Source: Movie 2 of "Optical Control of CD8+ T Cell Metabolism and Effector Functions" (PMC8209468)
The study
The authors put a light-driven proton pump, OptoMito-On (fungal pump Mac fused to a mitochondrial targeting sequence and GFP), into the mitochondrial inner membrane of mouse CD8+ T cells. It is designed to pump protons out of the matrix when lit. They test how mitochondrial activity relates to T cell functions, including migration.

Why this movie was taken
It is the OptoMito-On example; Movie 1 is the counterpart with control cells expressing GFP only. Activated mouse CD8+ T cells (day 4) transduced with OptoMito-On sit on glass coated with the adhesion molecule ICAM-1 and the chemokine CXCL12, in medium at 37°C. Single panel, greyscale transmitted light (bright field or DIC, 10x objective); no fluorescent marker is shown. Cells are illuminated during filming (caption: 500 nm; methods: Texas Red filter, 630 nm, 5 s on/5 s off). The printed clock runs from 00:00:00 to 00:19:40; methods state one image every 15 s for 20 min, but about 60 distinct frames suggest roughly 20 s. Scale bar top left, its number hard to read.

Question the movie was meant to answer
How do T cells carrying the light-driven pump behave on this surface during illumination, and what is their movement like?

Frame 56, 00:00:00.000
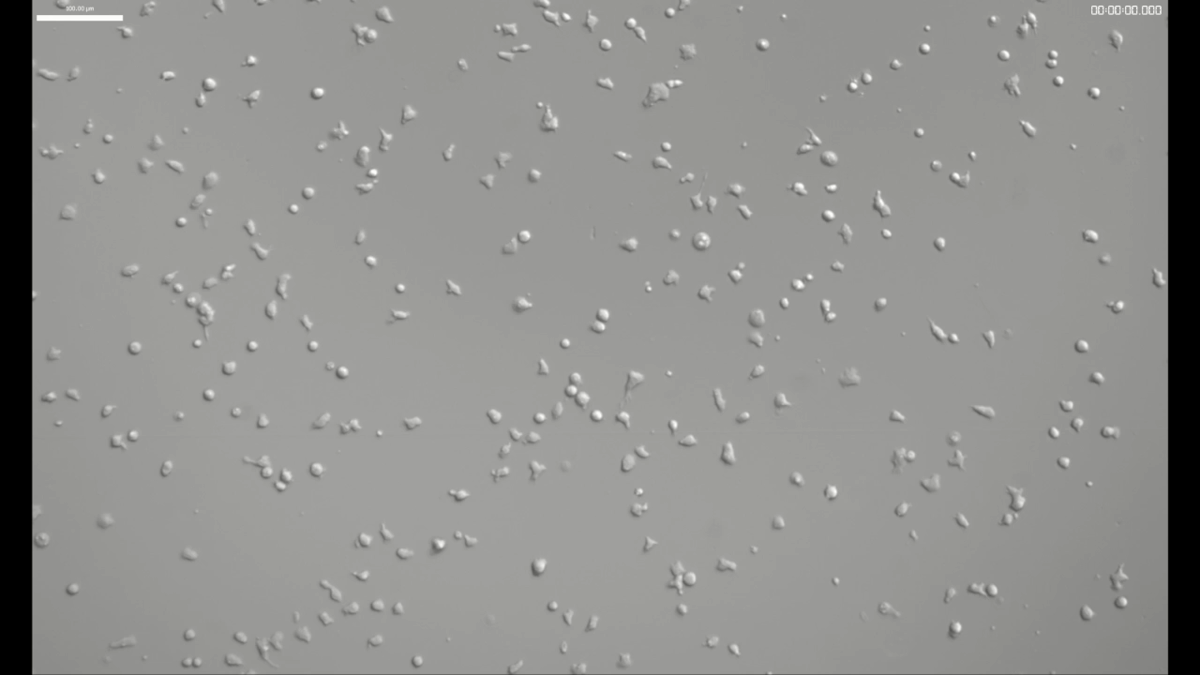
These activated CD8+ T cells have settled on ICAM-1 and CXCL12, and many are already adherent and polarised for crawling. Their integrin LFA-1 grips ICAM-1, while CXCL12 acts through CXCR4 to raise integrin affinity and trigger actin assembly. In migrating T cells generally, actin pushes out a leading edge while myosin II contracts the rear, the uropod, where mitochondria gather and probably supply ATP locally. OptoMito-On should add to this supply: when lit, it pumps protons out of the matrix, raising the proton gradient that drives ATP synthase. The experiment asks whether that changes motility. With no imposed chemokine gradient, I would expect crawling without a shared direction.

The population starts out mixed. Many cells are elongated or irregular, with a broad end and a narrow tail, and a few trail long, thin tethers, suggesting a rear still stuck to the substrate as the body moved on. Others are flattened and spread, while compact, bright, round cells are probably weakly attached, unpolarised, dividing or dying. Some touch in pairs or small clusters, but most sit apart, free to move. One frame gives shape, not speed, and without the GFP channel we cannot tell which cells carry the pump.

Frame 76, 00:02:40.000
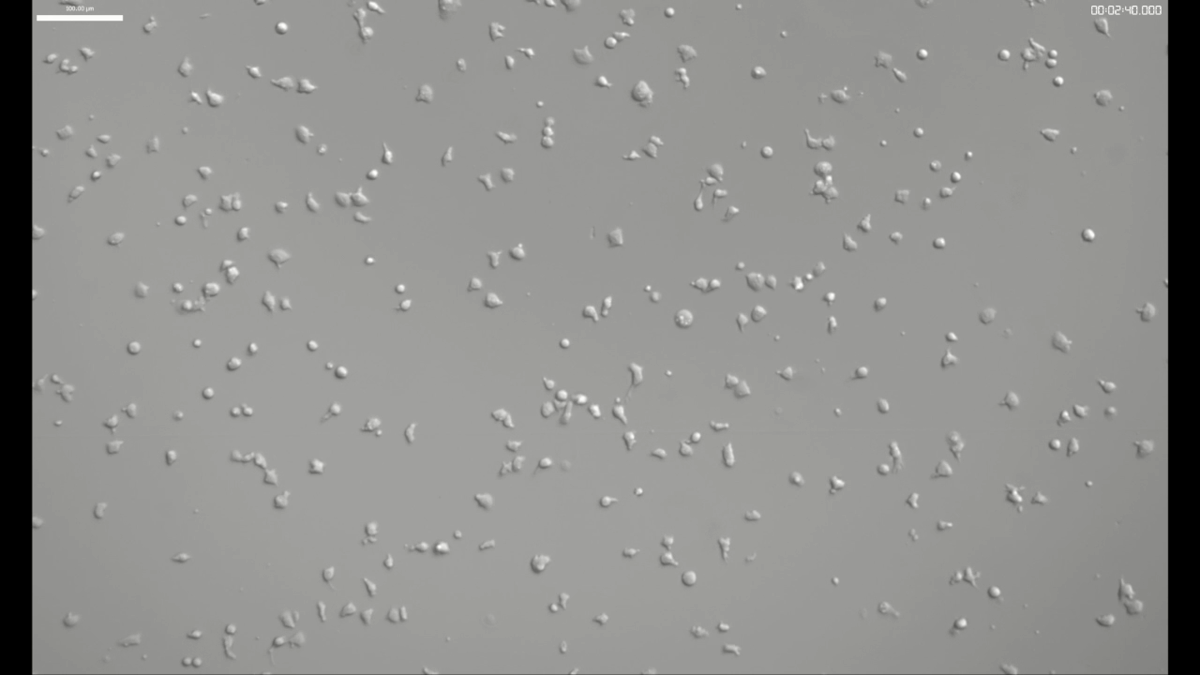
The polarised T cells are crawling: over 2 min 40 s many shift by a body length or more in assorted directions, as expected without an imposed gradient. They reshape as they go, extending new broad fronts and drawing in others, probably through actin growth coupled to myosin contraction and LFA-1 turnover. Many compact, round cells hold position while neighbours rearrange, so the motion isn't bulk drift, and those cells probably lack a stable front.

Adhesion release seems to limit some cells. The long-tethered cell near the centre remodels its body yet remains attached by its thin tail. Elsewhere, crawling cells run into stationary ones and form a small cluster. A large round cell behaves differently, travelling several diameters in about 40 s, then stopping; it probably rolled or was carried by fluid before sticking.

This shows active motility under illumination, but without a dark baseline or the control movie it cannot be credited to OptoMito-On.

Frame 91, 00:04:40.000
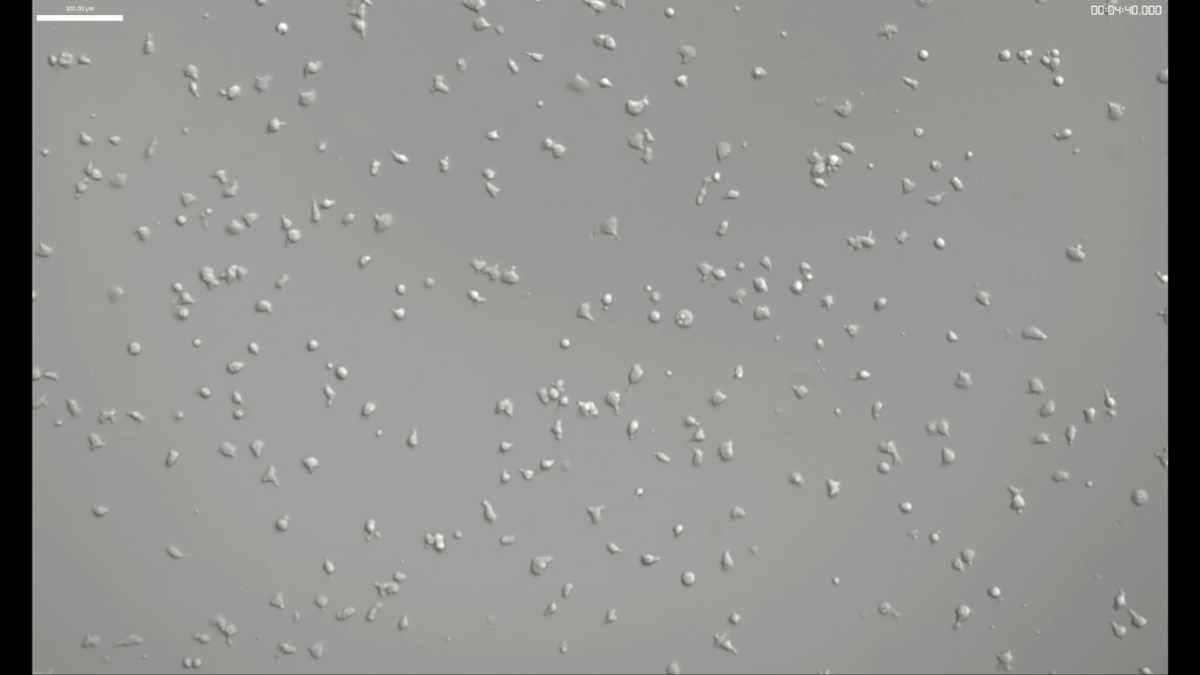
The T cells keep crawling without a shared direction, and their contacts form and break. A pair beside the upper-centre cluster merges with it and the group rearranges, while a chain on the left loosens. LFA-1 bonds are evidently turning over fast enough to let many cells move on.

Roundness is not a fixed state. A bright, round cell near the right side holds still, then within about 40 s becomes lobed, and by now has a broader, polarised shape and has shifted slightly. It was probably weakly attached, then engaged ICAM-1 and built an actin-rich front; lobes alone could be blebs of a dying cell, but the later spreading argues against that.

A different round cell travels over ten diameters in 2 min, about 115 µm/min, past polarised neighbours without visibly reshaping, and slows beside the large vesicle-filled cell that rolled in earlier. That is probably passive rolling or drift, and should not be counted as crawling.

The central tethered cell reshapes its front but is still held by its tail, supporting rear release as its limit. No change in overall motility is apparent.

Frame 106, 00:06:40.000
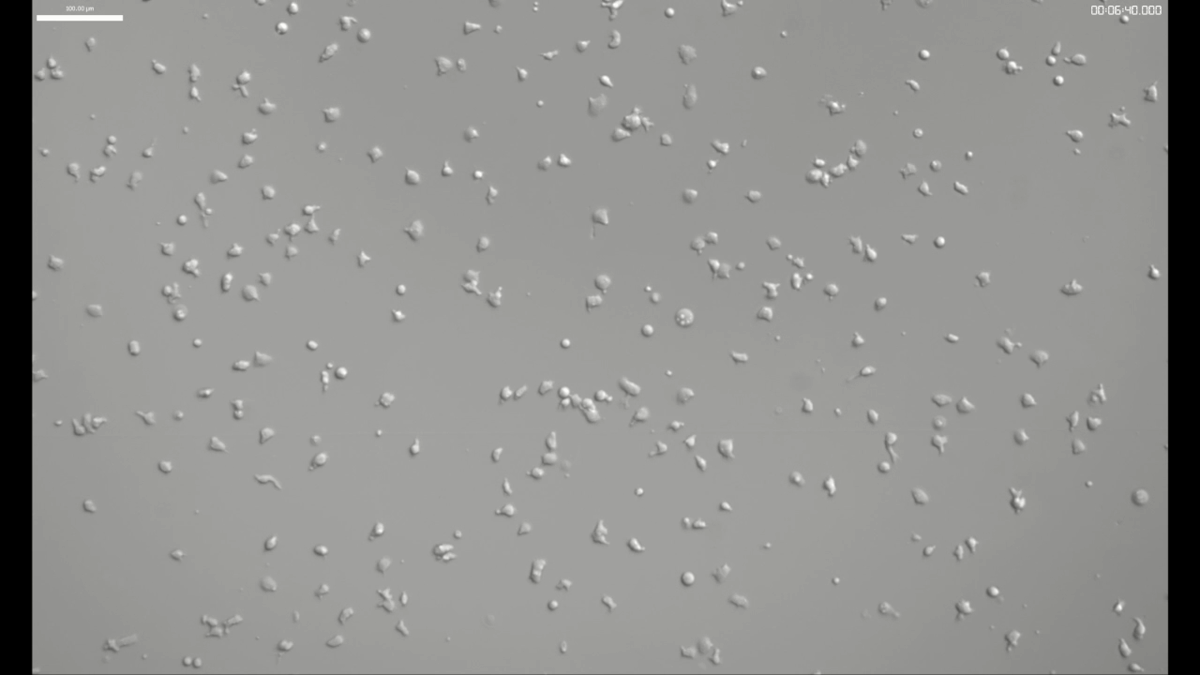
The crawling T cells keep breaking contacts and making new ones, with no shared direction. In the upper centre, a broad cell and a nearby trio close the gap and form a compact cluster, while one trio member crawls off alone. Just to the left, a touching pair holds together for most of the interval and then separates, and two cells joined by a fine strand part by about 06:20. These contacts look short-lived, probably chance collisions loosened by continued protrusion and adhesion turnover.

The long-tethered central cell is still not free. Its body rounds up at about 06:00, then spreads sideways, probably as contraction gives way to new protrusion, but a branched tail still runs to the same anchor. The elongated, tail-free cell below it is a neighbour that has swung its own front round. Another cell, above and to the left, lies against a short thread that has stood alone on the glass since filming began, so the thread is not its tail.

The large round cell with vesicle-like bodies, which rolled in and settled at about 00:40, stays fixed, perhaps stressed or dying.

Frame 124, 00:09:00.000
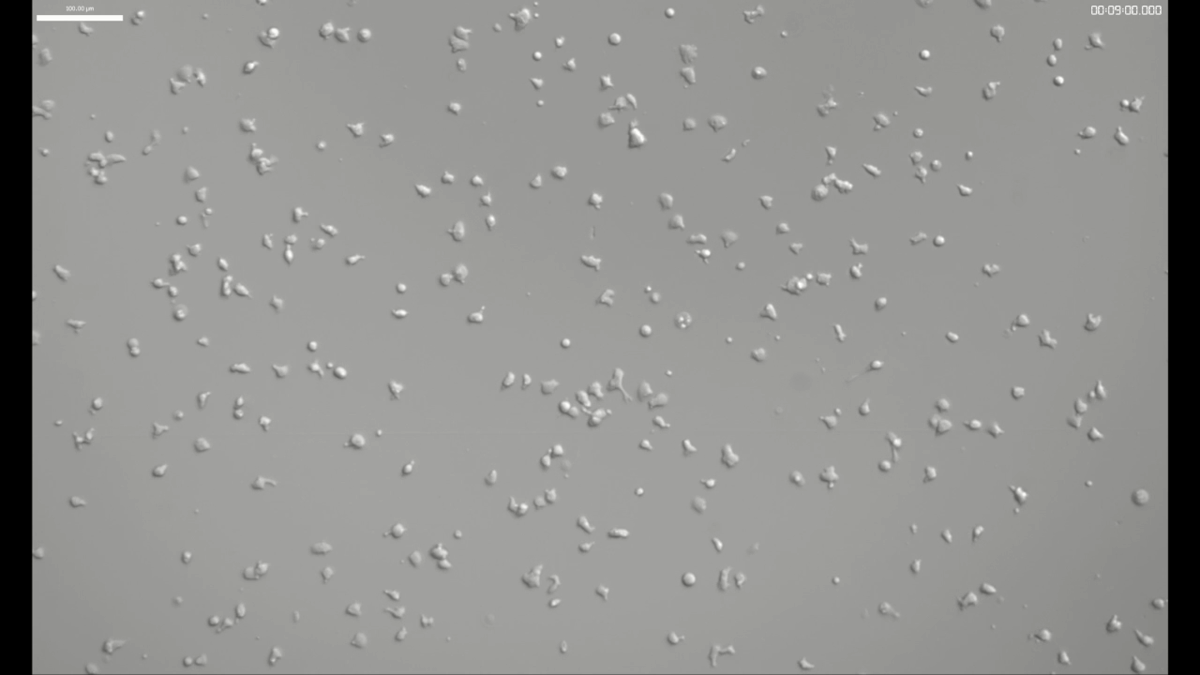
The central tethered T cell pushes out a broad new front while its rear stays anchored, so by about 08:20 its tail has thickened into a long stalk. Protrusion is outpacing rear release. In T lymphoblasts on ICAM-1, blocking calpain leaves the rear stuck and the cell elongated in a similar way (PMC2994845); whether slow LFA-1 turnover is the cause here is a guess.

In the upper centre, the cell that lay against the isolated thread crawls off within about 40 s, while the thread stays put. Because the thread was there before the cell came, this is a cell passing a fixed mark, not a tail breaking. A second cell with a small knob at its rear now crawls up toward the thread from below.

The upper-centre cluster loosens as several polarised cells spread away from a compact core, supporting short-lived contacts, while cells to its lower right gather into a new clump. The vesicle-filled round cell changes: its outline fades and its visible area falls by over a quarter between 07:40 and 09:00, consistent with dying, though focus or a shape change is possible. Several compact cells stay put. Motility continues without a sudden population-wide change under illumination.

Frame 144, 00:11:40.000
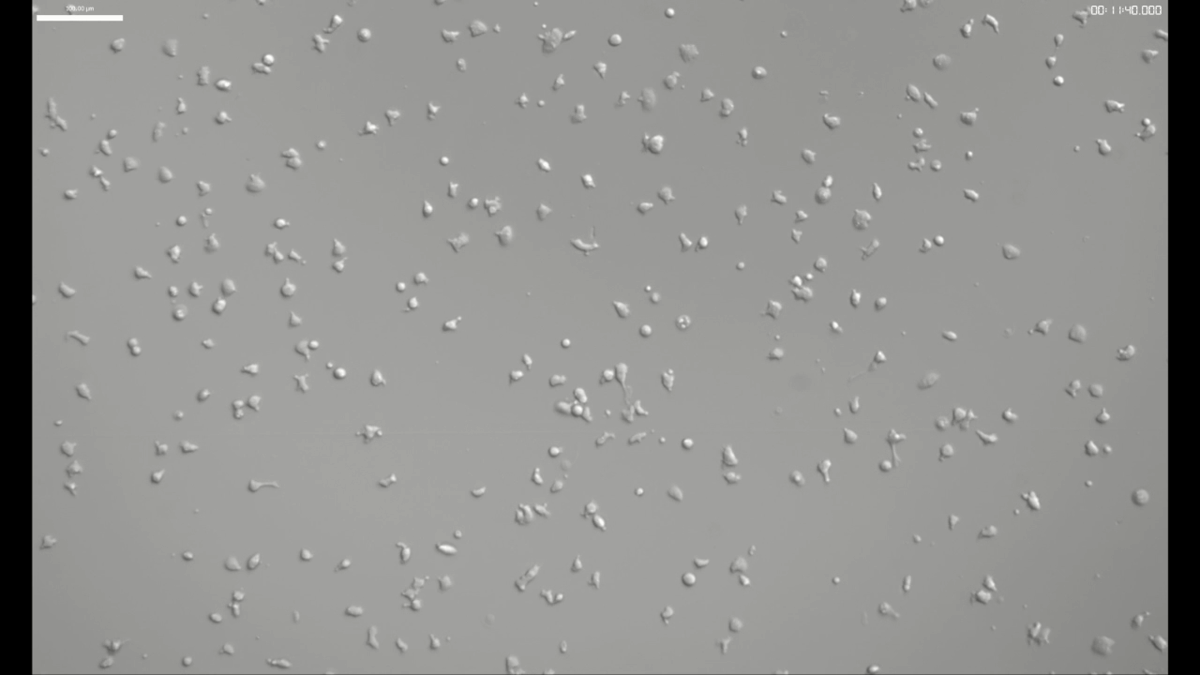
The T cells keep crawling without a shared direction. In the upper centre, the second cell reaches the lower end of the isolated thread at about 10:00–10:40 and spreads sideways against it, its knobbed rear still pointing away. The thread does not bend, so the cell is probably just touching a fixed mark. In the central cluster, the formerly tethered cell keeps its long stalk, which by 11:00 ends among a neighbour that has crawled up to it, as if its front pulls while its rear adhesions hold.

Other cells manage the full cycle. To the left, a polarised cell advances roughly two body lengths with its narrow tail consistently behind, implying a stable front–rear axis, probably myosin-retracted. Nearby, a touching pair separates: one partner flattens broadly for about a minute, then narrows and moves off, probably by regaining actin polarity.

A small round cell pauses, covers about five diameters in some 40 s, then stops. It heads much the same way as the earlier glides, so it is again more like rolling or drift than crawling.

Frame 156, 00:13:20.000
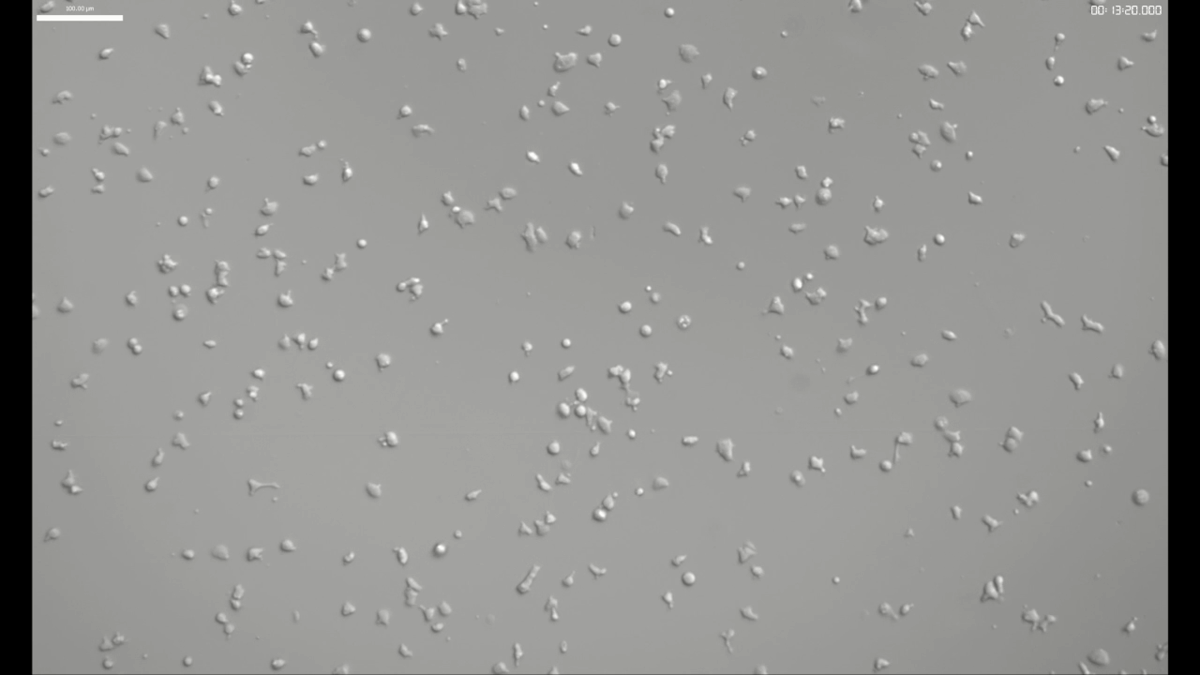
The T cell lying against the isolated thread in the upper centre moves away from it. It first stretches out along one side, then over about 40 s draws its rear in and rounds up about a cell diameter away, probably by myosin contraction, leaving the thread standing where it has been throughout. The stalked cell in the central cluster gains no ground: its stalk shortens while its body stays put and compacts, probably because contraction outpaces protrusion.

Contacts keep turning over: left of centre, neighbours close around a round cell that stays in place, forming a clump.

The small round cell that had just stopped sits still for about 20 s, then glides on over ten diameters in 80 s on a nearly straight path without reshaping. That is about 100 µm/min, far faster than the 13–17 µm/min reported for crawling T cells on ICAM-1 (PMC2994845), and it keeps to its previous bearing. It is probably detached and drifting, and would inflate averaged speeds. The crawlers show no sudden collective speed change.

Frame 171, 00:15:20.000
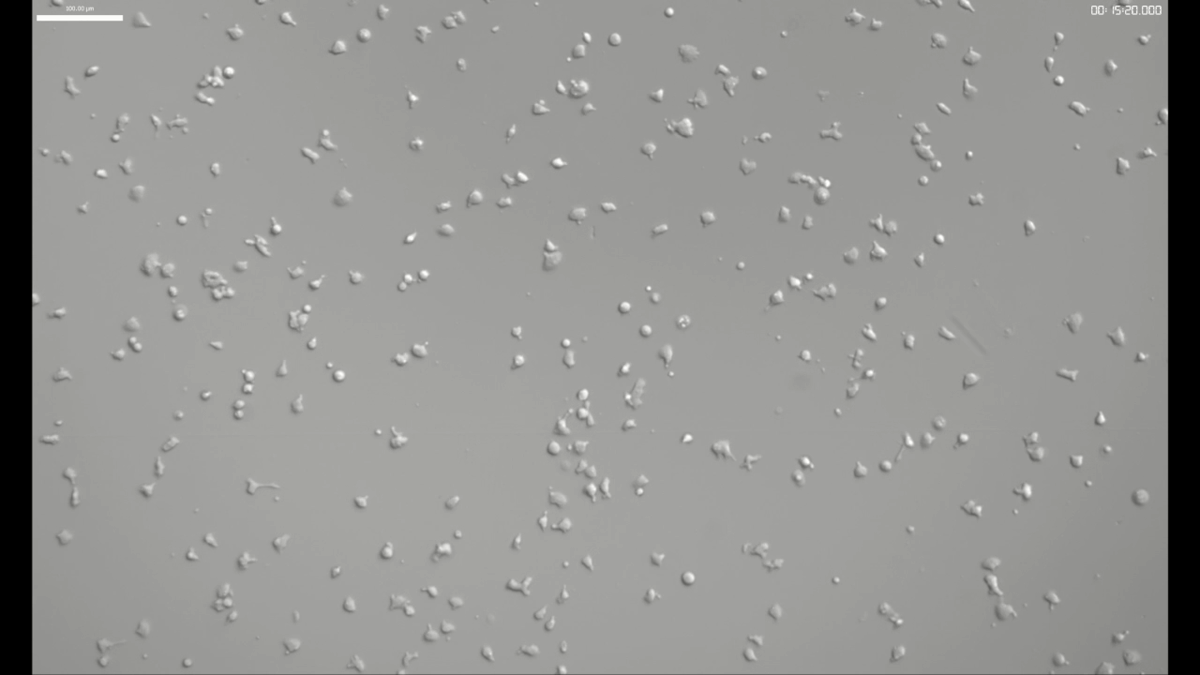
The central T cell finally draws in its stalk. Around 14:00–14:20 the stalk disappears as body and rear close up, probably by myosin contraction, and the body ends against the neighbour at its old anchor. The pair then stays pressed together, with the freed cell spreading broadly, so letting go of the rear does not by itself carry the cell away.

Elsewhere the cells keep moving in assorted directions. In the upper centre, a tight trio loosens within about a minute into three separate cells, supporting brief, chance contacts. Yet a nearby pair stays touching throughout, swinging from side by side to end to end as it shifts about a cell length, so some contacts hold longer, perhaps from adhesion or shared paths. The cell that left the isolated thread moves further off, spreading broadly with its knobbed rear behind, while the thread stays put. Other tethered cells remain held.

A faint fibre sweeps past attached cells that do not follow, so the medium is moving. That supports drift for the fast round cells, although the fibre takes a different bearing, so the flow is probably uneven. I see no sudden speeding or stalling.

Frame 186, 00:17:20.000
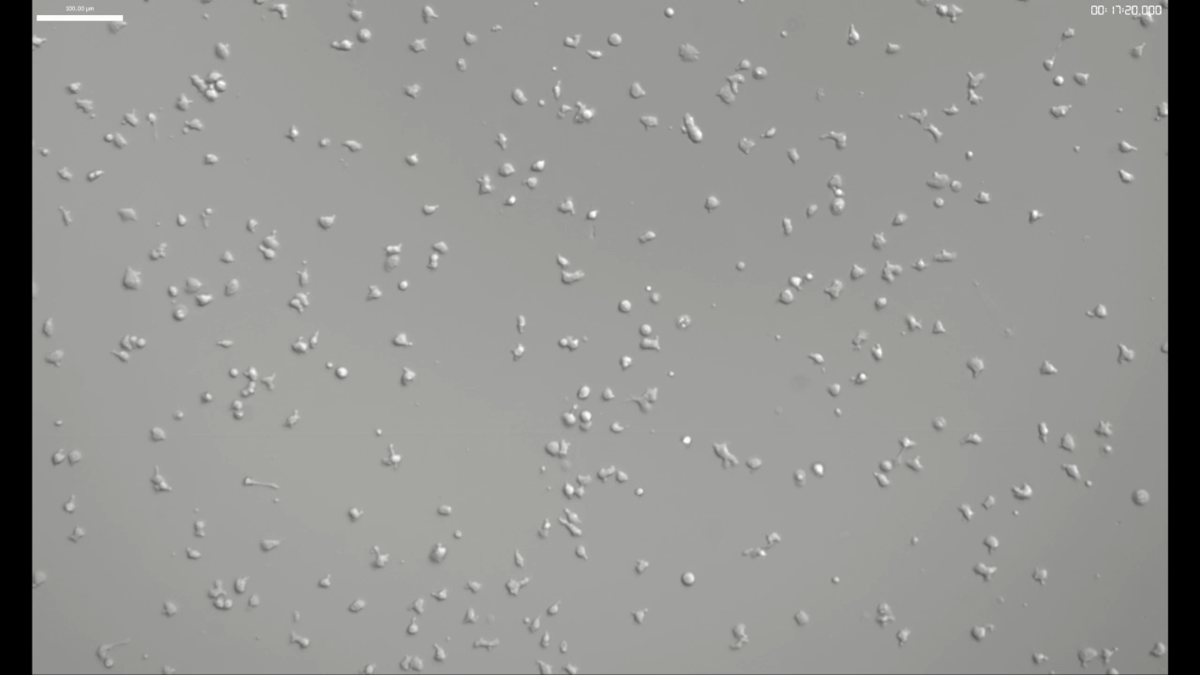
The T cells keep crawling in assorted directions, and some compact cells become motile within a minute, probably by regaining LFA-1 grip and actin polarity. Left of centre, one of a compact trio elongates and moves away in about 40 s, while another broadens as a new neighbour arrives. Roundness here again looks like a passing state, although several isolated round cells stay put.

A new tether forms in the central group. The cell that had drawn in its stalk and its compact neighbour pull apart, joined by a strand at about 16:20–16:40; the neighbour then moves off, leaving the star-shaped cell with a thin tail pointing toward it. Pulling between adhering cells can probably make such tails as well as a rear stuck to ICAM-1.

Contacts remain short-lived. A touching pair swings end to end, then separates; an upper-centre group packs together before splitting into individual cells. The isolated thread stays fixed as one earlier visitor moves farther off and a compact cell reaches its top.

Typical crawling displacement is now about 8–9 µm/min against 6 in the first interval, a gradual rise with no abrupt speeding or stalling under illumination.

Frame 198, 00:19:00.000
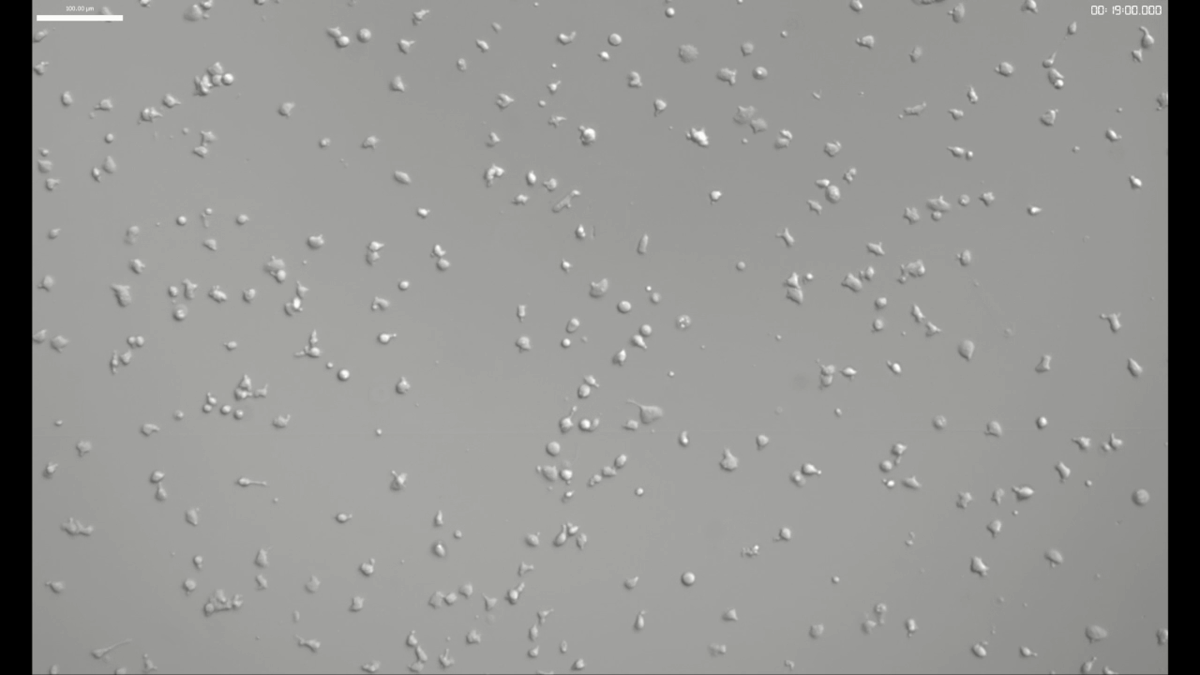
The T cells keep building and dismantling their fronts as they crawl without a shared direction. In the central group, the star-shaped cell, apparently the one tethered since the start, consolidates its several projections into one broad fan with a thin tail trailing behind. It probably concentrates actin growth on one side while myosin narrows the rear, but the tail stays extended and the body gains little ground, so polarity alone does not ensure travel. Above it, a broad cell leaves its compact partner, moving about 30 µm in 100 s, a plausible T cell crawling speed. A bright, round cell lower down elongates late without moving far, while the vesicle-filled cell stays fixed.

The compact cell that reached the isolated thread now slips past it, and the thread neither bends nor follows, as expected of a mark or residue fixed to the glass.

Other tethered cells remain held. Near the end of filming, illuminated cells crawl slightly faster than at the start, about 9 against 6 µm/min, without any abrupt change; this movie alone cannot credit OptoMito-On for that.

